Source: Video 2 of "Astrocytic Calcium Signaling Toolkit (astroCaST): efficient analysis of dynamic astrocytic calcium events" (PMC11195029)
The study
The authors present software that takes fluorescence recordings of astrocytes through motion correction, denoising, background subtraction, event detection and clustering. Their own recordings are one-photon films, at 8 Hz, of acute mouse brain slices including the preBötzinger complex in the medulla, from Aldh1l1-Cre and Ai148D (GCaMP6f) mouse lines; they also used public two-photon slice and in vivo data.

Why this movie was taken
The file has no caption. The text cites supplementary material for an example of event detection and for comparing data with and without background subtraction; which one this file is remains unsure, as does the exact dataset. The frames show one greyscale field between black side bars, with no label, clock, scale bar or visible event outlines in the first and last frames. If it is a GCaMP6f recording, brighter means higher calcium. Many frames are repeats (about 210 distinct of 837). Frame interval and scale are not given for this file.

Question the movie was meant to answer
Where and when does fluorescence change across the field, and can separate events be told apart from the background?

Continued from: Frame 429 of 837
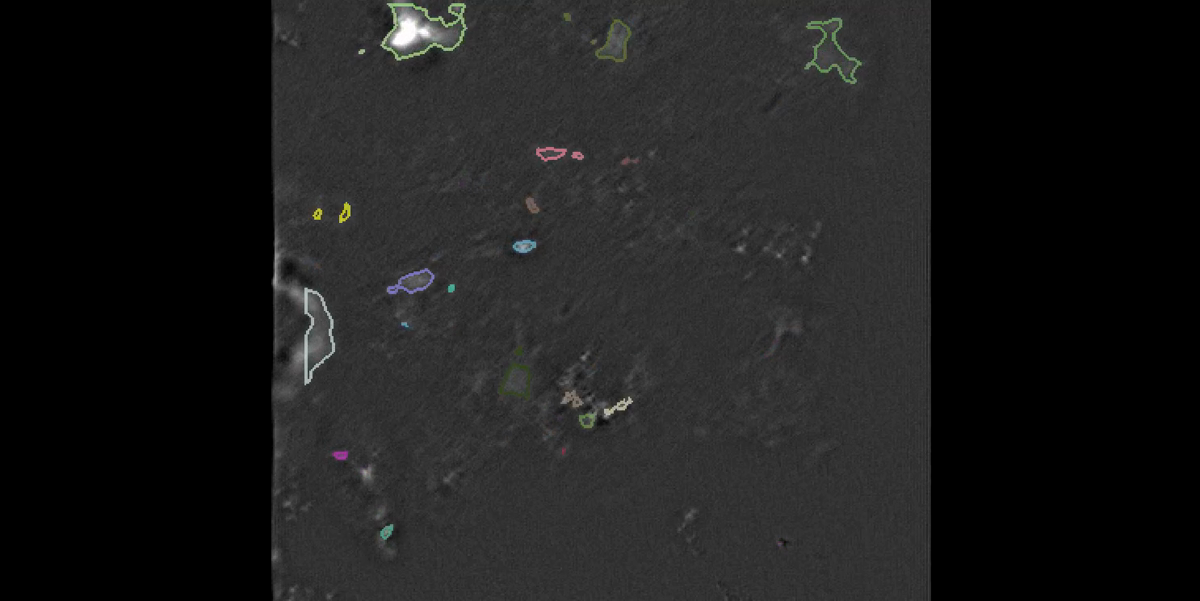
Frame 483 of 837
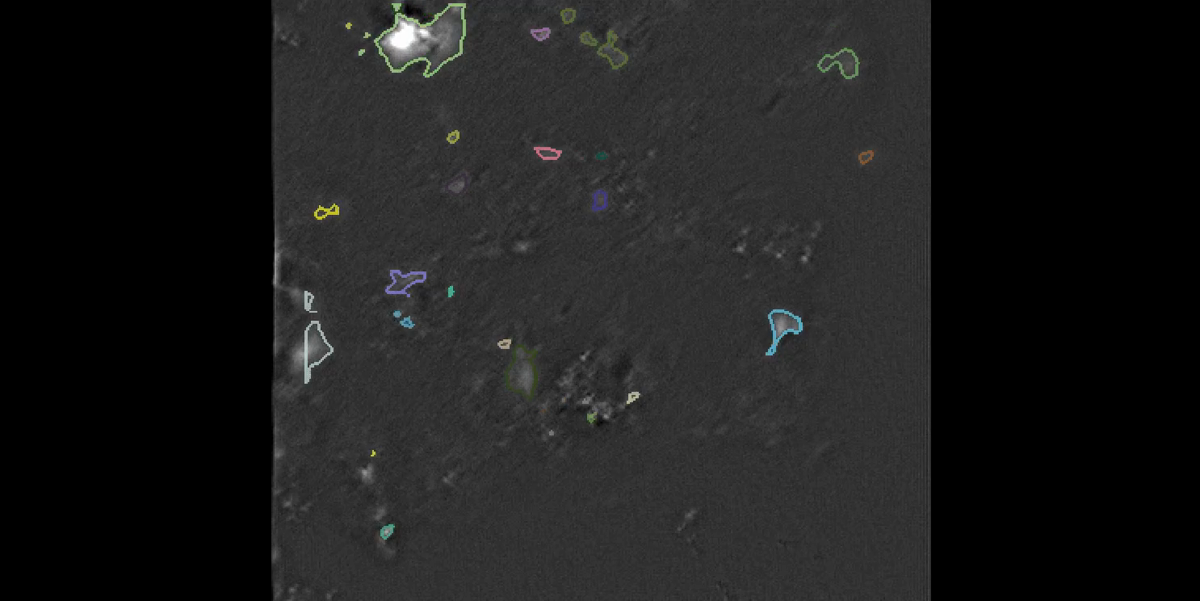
Calcium is rising again in the branched structure, this time mainly in its rounded end. Detection begins as a small patch there and spreads across it, then a separate spot appears down the stalk and joins the main event as both brighten. Release may spread into the process, but the separate spot also allows a local start there. Without subtraction the rounded end brightens by about a tenth while the foot changes little, so its parts again respond unequally.

The dominant upper territory stays very bright, and its arm strengthens and extends inward. The arm also brightens by about a tenth without subtraction, so this spread is real. Its outer margin darkens only after subtraction, which is a baseline error rather than tissue movement.

The central pair loses its marks, the first body shrinking to its core before leaving a faint glow, as continued clearance predicts. The far-upper branched territory splits, and its outer part disappears first. The edge territory holds for most of the interval, then divides. Near the granular dark patch, the strip contracts, but the compartment that was elongated earlier gradually brightens again, so recovery and recruitment remain local.

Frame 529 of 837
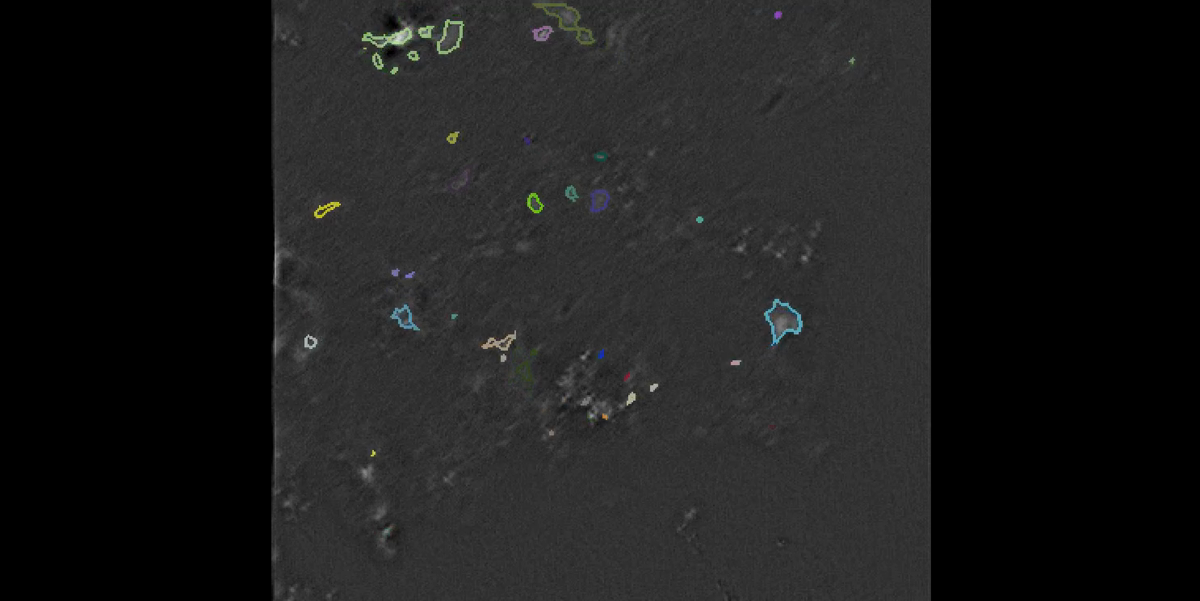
The dominant upper territory begins a slow decline that subtraction makes look like a collapse. Its outline opens at an interior gap that widens into a cleft between the bright core and a crescent of outer tissue; the crescent then breaks into specks, leaving the arm as a separate patch. In the unsubtracted view there is no cleft or crescent: the core stays near the display ceiling, the arm loses only about 4%, and the cleft tissue hardly changes. The pattern is therefore mainly over-subtraction around a long-lasting signal, not calcium recovering from within. Continued release or slow removal could keep calcium this high.

The branched structure is still active. Its stalk drops out late while its rounded end extends the other way and keeps brightening without subtraction, suggesting that release persists in the soma or thick branch. The edge territory shrinks slowly, then collapses to a small ring. At the curved-band body, small marks join into a compartment as the fluorescence beneath rises by about 6%.

New recruitment is weak and local. Beside the granular cluster, a compartment fades as its neighbouring strip grows, then thins. Near the upper edge, spots join into a chain while an inner branch disappears. In the central upper tissue, two small events start in succession beside a persistent one, but a shared trigger is unproven.

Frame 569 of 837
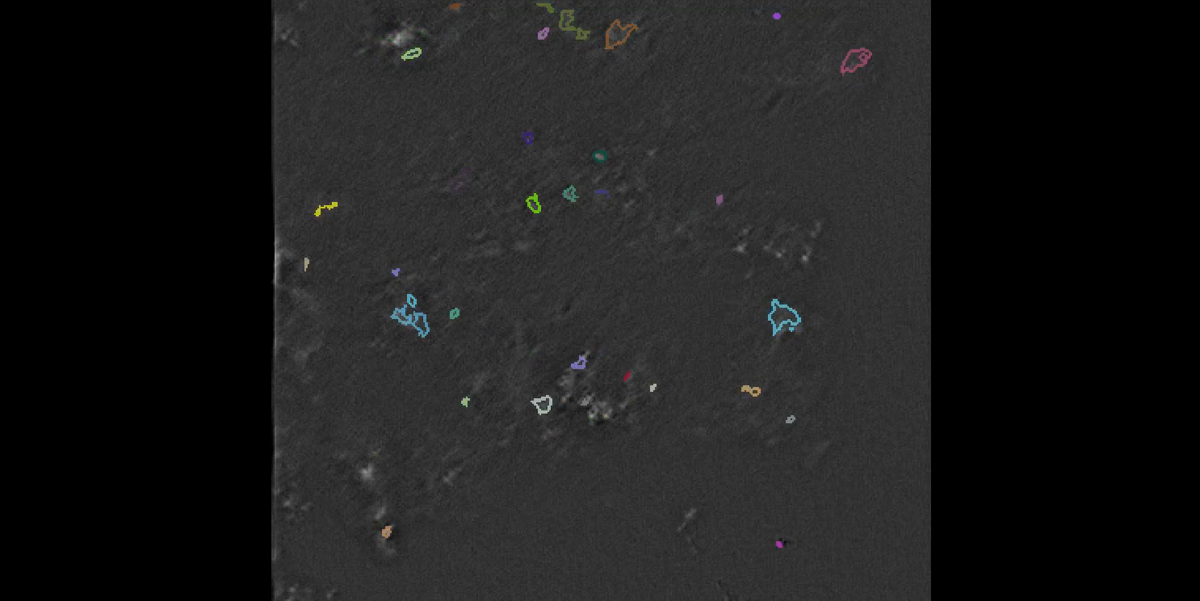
Calcium is falling in the dominant upper territory while an earlier site becomes active again. The territory loses its arm and flank fragments, then the mark over its core, leaving a small ring and a still-bright core. Without subtraction the arm loses about a tenth and the core only a few percent, so clearance has reached the arm first and the core outlasts its mark. The dark areas beside it fade too, as expected of a baseline error linked to its signal.

The branched structure holds its outline, then dims and is notched near the stalk. Its rounded end keeps its brightness without subtraction, so calcium there is probably sustained rather than cleared.

At the curved-band body, points appear along the margin of the detected compartment, then form an adjoining lobe and a separate ring as the original part narrows. The unsubtracted body keeps brightening slowly, by about 4%, so this is probably renewed calcium activity in that cell. Release may be passing to neighbouring processes, though independent starts are possible.

Elsewhere, specks in the far upper tissue fuse quickly into a territory. Another rises over a faint structure beside the upper-edge chain, which is breaking up. Near the granular cluster, the earlier compartment and strip disappear before a rounded event starts at a different site, so renewed release of the same compartment is unlikely.

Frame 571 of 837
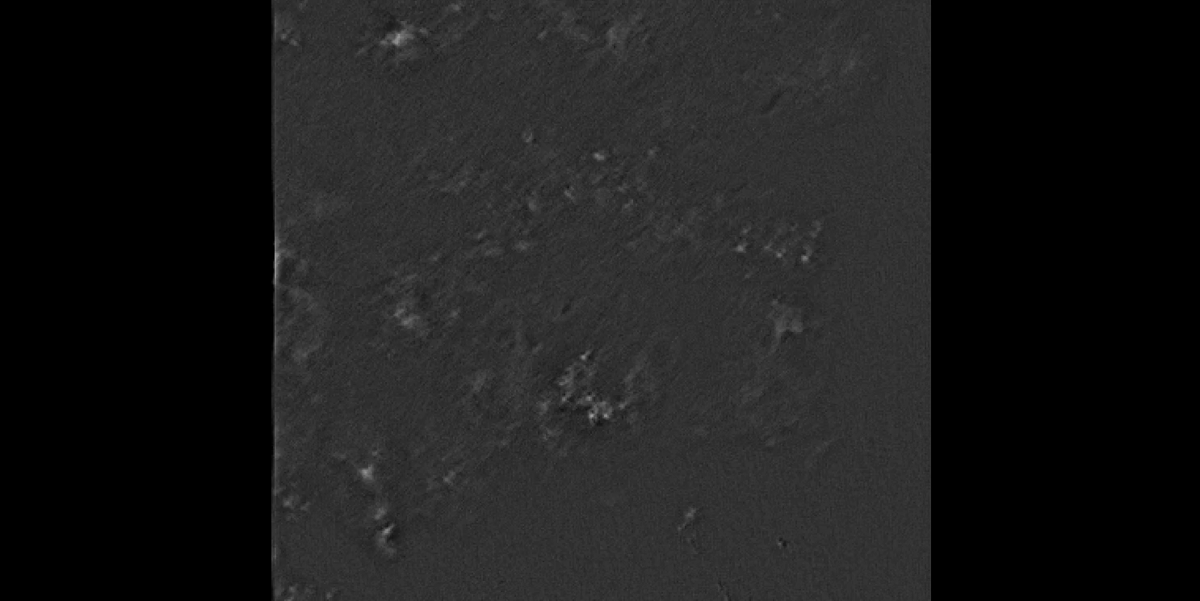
Astrocyte calcium probably did not fall everywhere at once: every event mark disappears in one step, but the fluorescence beneath persists. As in the earlier gap, detection has lapsed rather than the network falling silent, so event identities across it are uncertain.

The unmasked signal helps interpret the sites. The curved-band body contains two bright spots joined by a diffuse glow, which favours its marked lobes being parts of one active soma or branch region over wholly independent starts. The branched structure keeps a weak glow in its rounded end and tapering stalk, and its unsubtracted signal is unchanged, consistent with sustained calcium. The former dominant upper territory retains its bright core, still far above its level before the rise.

Several other marked sites, including the far-upper territory, show only a faint haze, so those calcium rises were probably weak. In the lower tissue, an isolated marked speck is a tight bright-dark pair, more likely a fixed structure left by subtraction than calcium release.

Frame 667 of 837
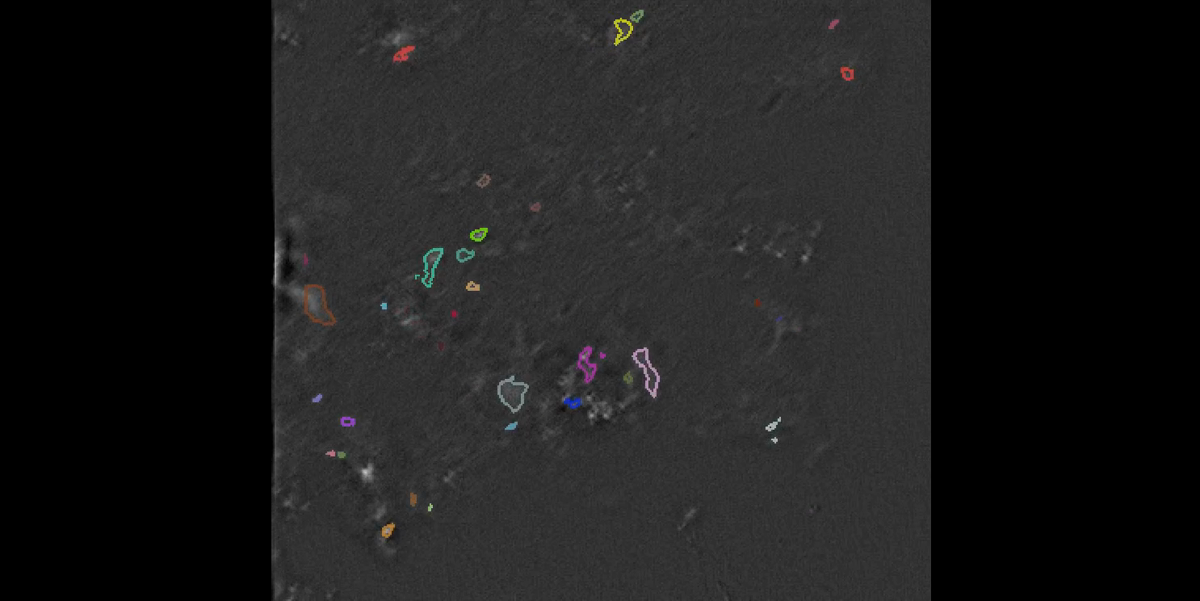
Calcium signalling appears to pass between small neighbouring compartments as several earlier rises recover. Beside the granular cluster, two small territories brighten and then shrink away, while the tissue between them starts from a small patch, grows into a rounded body and brightens. ATP or IP3 passing from the flanks could recruit it, but independent release would look the same. On the cluster's other side, a speck lengthens into a strip, probably along a process.

The far-upper and upper-edge territories brighten before detection resumes, then contract to a ring and a crescent. The branched structure fades to a thin form and loses about a fifth of its unsubtracted brightness, so its calcium is now truly cleared. The former dominant upper core also falls by about a third.

At the curved-band body, a sharp dark spot appears in one step beside a bright halo, then both fade. Without subtraction that spot does not darken; it brightens slightly on one of the brightest cells. It is therefore over-subtraction, and the halo's outline is unreliable, although the cell itself is still raised. At the edge, a new territory expands late beside a similarly false dark patch. The lower bright spot, barely marked, gains about a third in the unsubtracted view, a slow rise that detection misses.

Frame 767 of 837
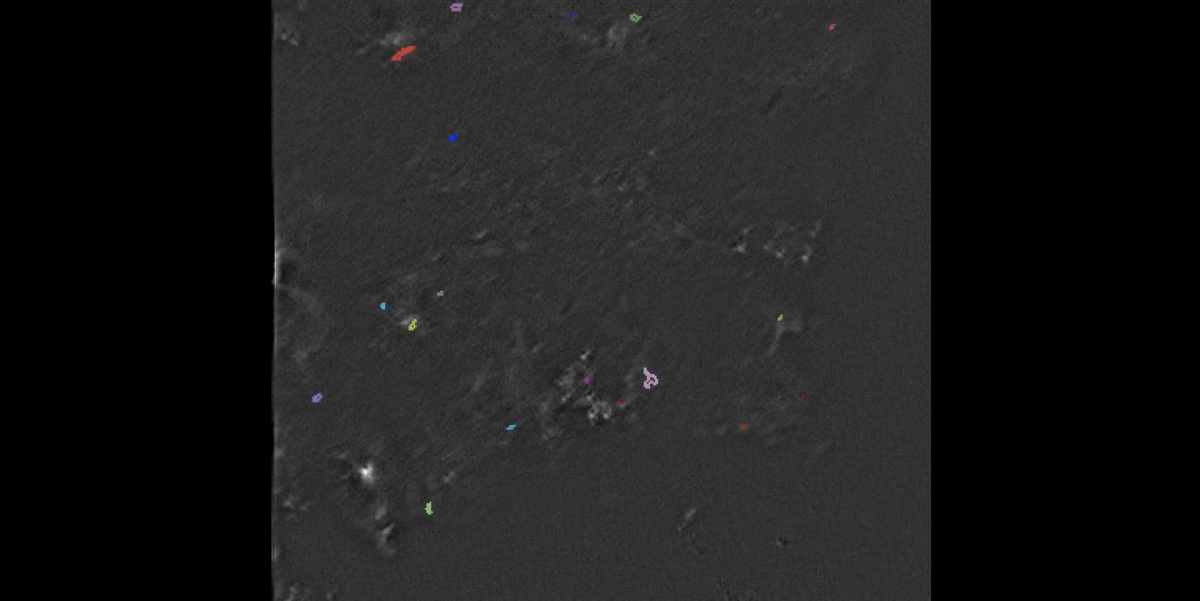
Detected calcium events die away across the field while one cell brightens strongly. Fluorescence falls with most marks while some small marks remain, so unlike the earlier detection gaps this is mostly real recovery. The rounded body beside the granular cluster holds its outline, then shrinks quickly and disappears. The strip on the cluster's other side shortens gradually to a small remnant.

The exception is the lower bright spot. It gains about a fifth in the unsubtracted view during this interval and passes its early peak, yet carries almost no mark and brightens only slightly after subtraction. A slow calcium rise, absorbed into the background estimate, would explain this; a slow change of focus at that cell cannot be excluded.

Activity elsewhere shifts locally. Near the curved band, an elongated compartment collapses as its small neighbour widens, holds and later fades, which could be a handover or independent release. The patch within the granular cluster broadens before it too is lost, but the granules beneath stay bright, again marking persistent structure.

At the side edge, the territory loses its tail, persists as a body, then vanishes as the adjoining dark patch weakens. The dark patch is steady without subtraction, so the pairing reflects baseline error rather than movement.

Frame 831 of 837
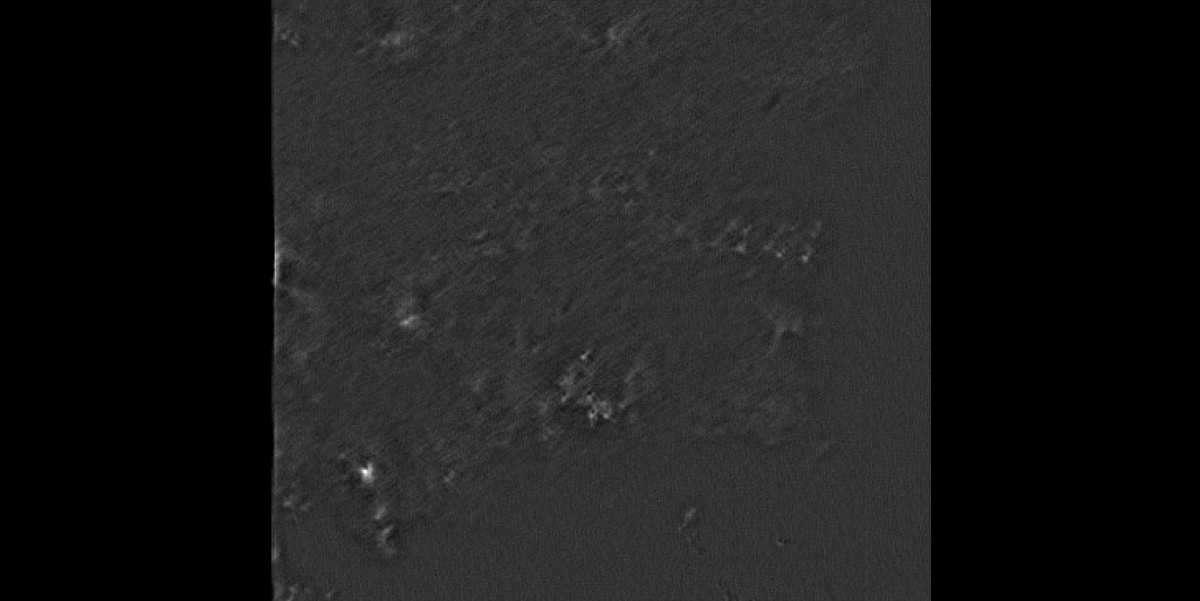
The last detected calcium rises die out site by site, but the astrocyte network is not all at rest. The small marks in the central tissue and granular cluster go first. The strip near the upper edge thins, splits at its middle into two remnants and then disappears, as expected if pumps clear a process unevenly, although an uneven signal sinking through threshold would look the same. A speck beside the lower bright spot appears only briefly. Little fluorescence is lost with these marks, so the final events were probably weak.

Three unmarked sites are rising or still high. The lower bright spot ends slightly brighter than at any earlier time in the unsubtracted view, the curved-band body gains about 5%, and a patch beyond the branched foot also brightens, while the rest of the field does not. Such local increases fit slow calcium rises better than a general drift, though a local focus change remains possible. The granules and the faint branched structure hold their form, favouring persistent structure there. The absence of marks therefore shows that detection has ended, not that signalling has.

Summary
The tissue is probably a network of astrocytes reporting calcium with GCaMP6f. In astrocytes generally, IP3-driven release from the endoplasmic reticulum and entry through fine processes raise calcium, and pumps restore rest.

Here, mostly confined compartments rose and recovered at different times. The lower bright spot and the rounded body at the curved band were bright by frame 93, and the branched structure was near its peak by 191 (highest near 210). Its foot rose again by 309 as the rounded end faded. Two central bodies brightened in succession by 385, and an upper territory dominated from 429 to 483. The branched structure's rounded end rose again by 483. Detected activity then weakened until the last marks vanished by 831.

The companion Video 1 shows the same recording before and after subtraction, without marks. In it, several signals outlast their marks: the upper territory's core stays near the display ceiling until about 560, and the lower bright spot declines slowly to about 540, then climbs to its highest level at the end without a substantial mark. Without a frame interval, durations in seconds are unknown.

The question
The movie answers partly. Strong, fairly fast events stand apart clearly: the branched structure (191), the central pair separated by dark tissue (385) and the upper territory (429). All three are also visible without subtraction.

Slow or long events are less well captured. The background estimate absorbs them, so outlines shrink or split early: the lower site by 153, the far-upper territory by 241, and the cleft and crescent at 529, which is absent without subtraction. Dark patches beside active tissue, at the side edge and at the curved-band body after 571, do not dim without subtraction and the tissue does not measurably shift, so they are baseline errors rather than movement. Marks also vanish field-wide at 289–307 and 571–593 while fluorescence persists. Granules bright from 1 to 831 are probably persistent structure. Splits, mergers and event ends should therefore not be read directly as calcium spread or clearance.

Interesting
1. The same sites become active repeatedly. The branched structure rises at 31, by 191 and again by 483; the curved-band body by 93 and again slowly from about 360 to 600; the elongated compartment beside the granular cluster near 190 and 475. They could be hotspots with more receptors, richer stores or stronger synaptic input. Recurrence is fairly sure; the cause is not. Longer recordings with neuronal activity blocked, or in IP3R2-knockout mice, would test this; loss of IP3R2 reduces microdomain activity only partly (PMC8216559), so what survives would also be informative.

2. The branched structure's parts behave separately, with and without subtraction: the foot clears before the rounded end by 241, then rises by 309 while the rounded end fades. This could mean local release or calcium entry in one process. Confidence is moderate, because the parts may belong to different cells. Sparse labelling and faster imaging, with store depletion or calcium-free solution, would separate these explanations.

3. A slow rise escapes detection. The lower bright spot brightens by about 70% between 529 and 831 in displayed units while the field dims slightly. A slow calcium rise is likely, but a local focus change is possible. A calcium-insensitive second label, and detection with a longer baseline window, would test this.

4. Neighbours sometimes brighten in succession, as in the central pair (385) and beside the granular cluster (667). ATP or gap-junction signalling could recruit them, but confidence is low because coincidence is possible. Shuffled event times would test for excess succession; purinergic or gap-junction blockers would then test the route.

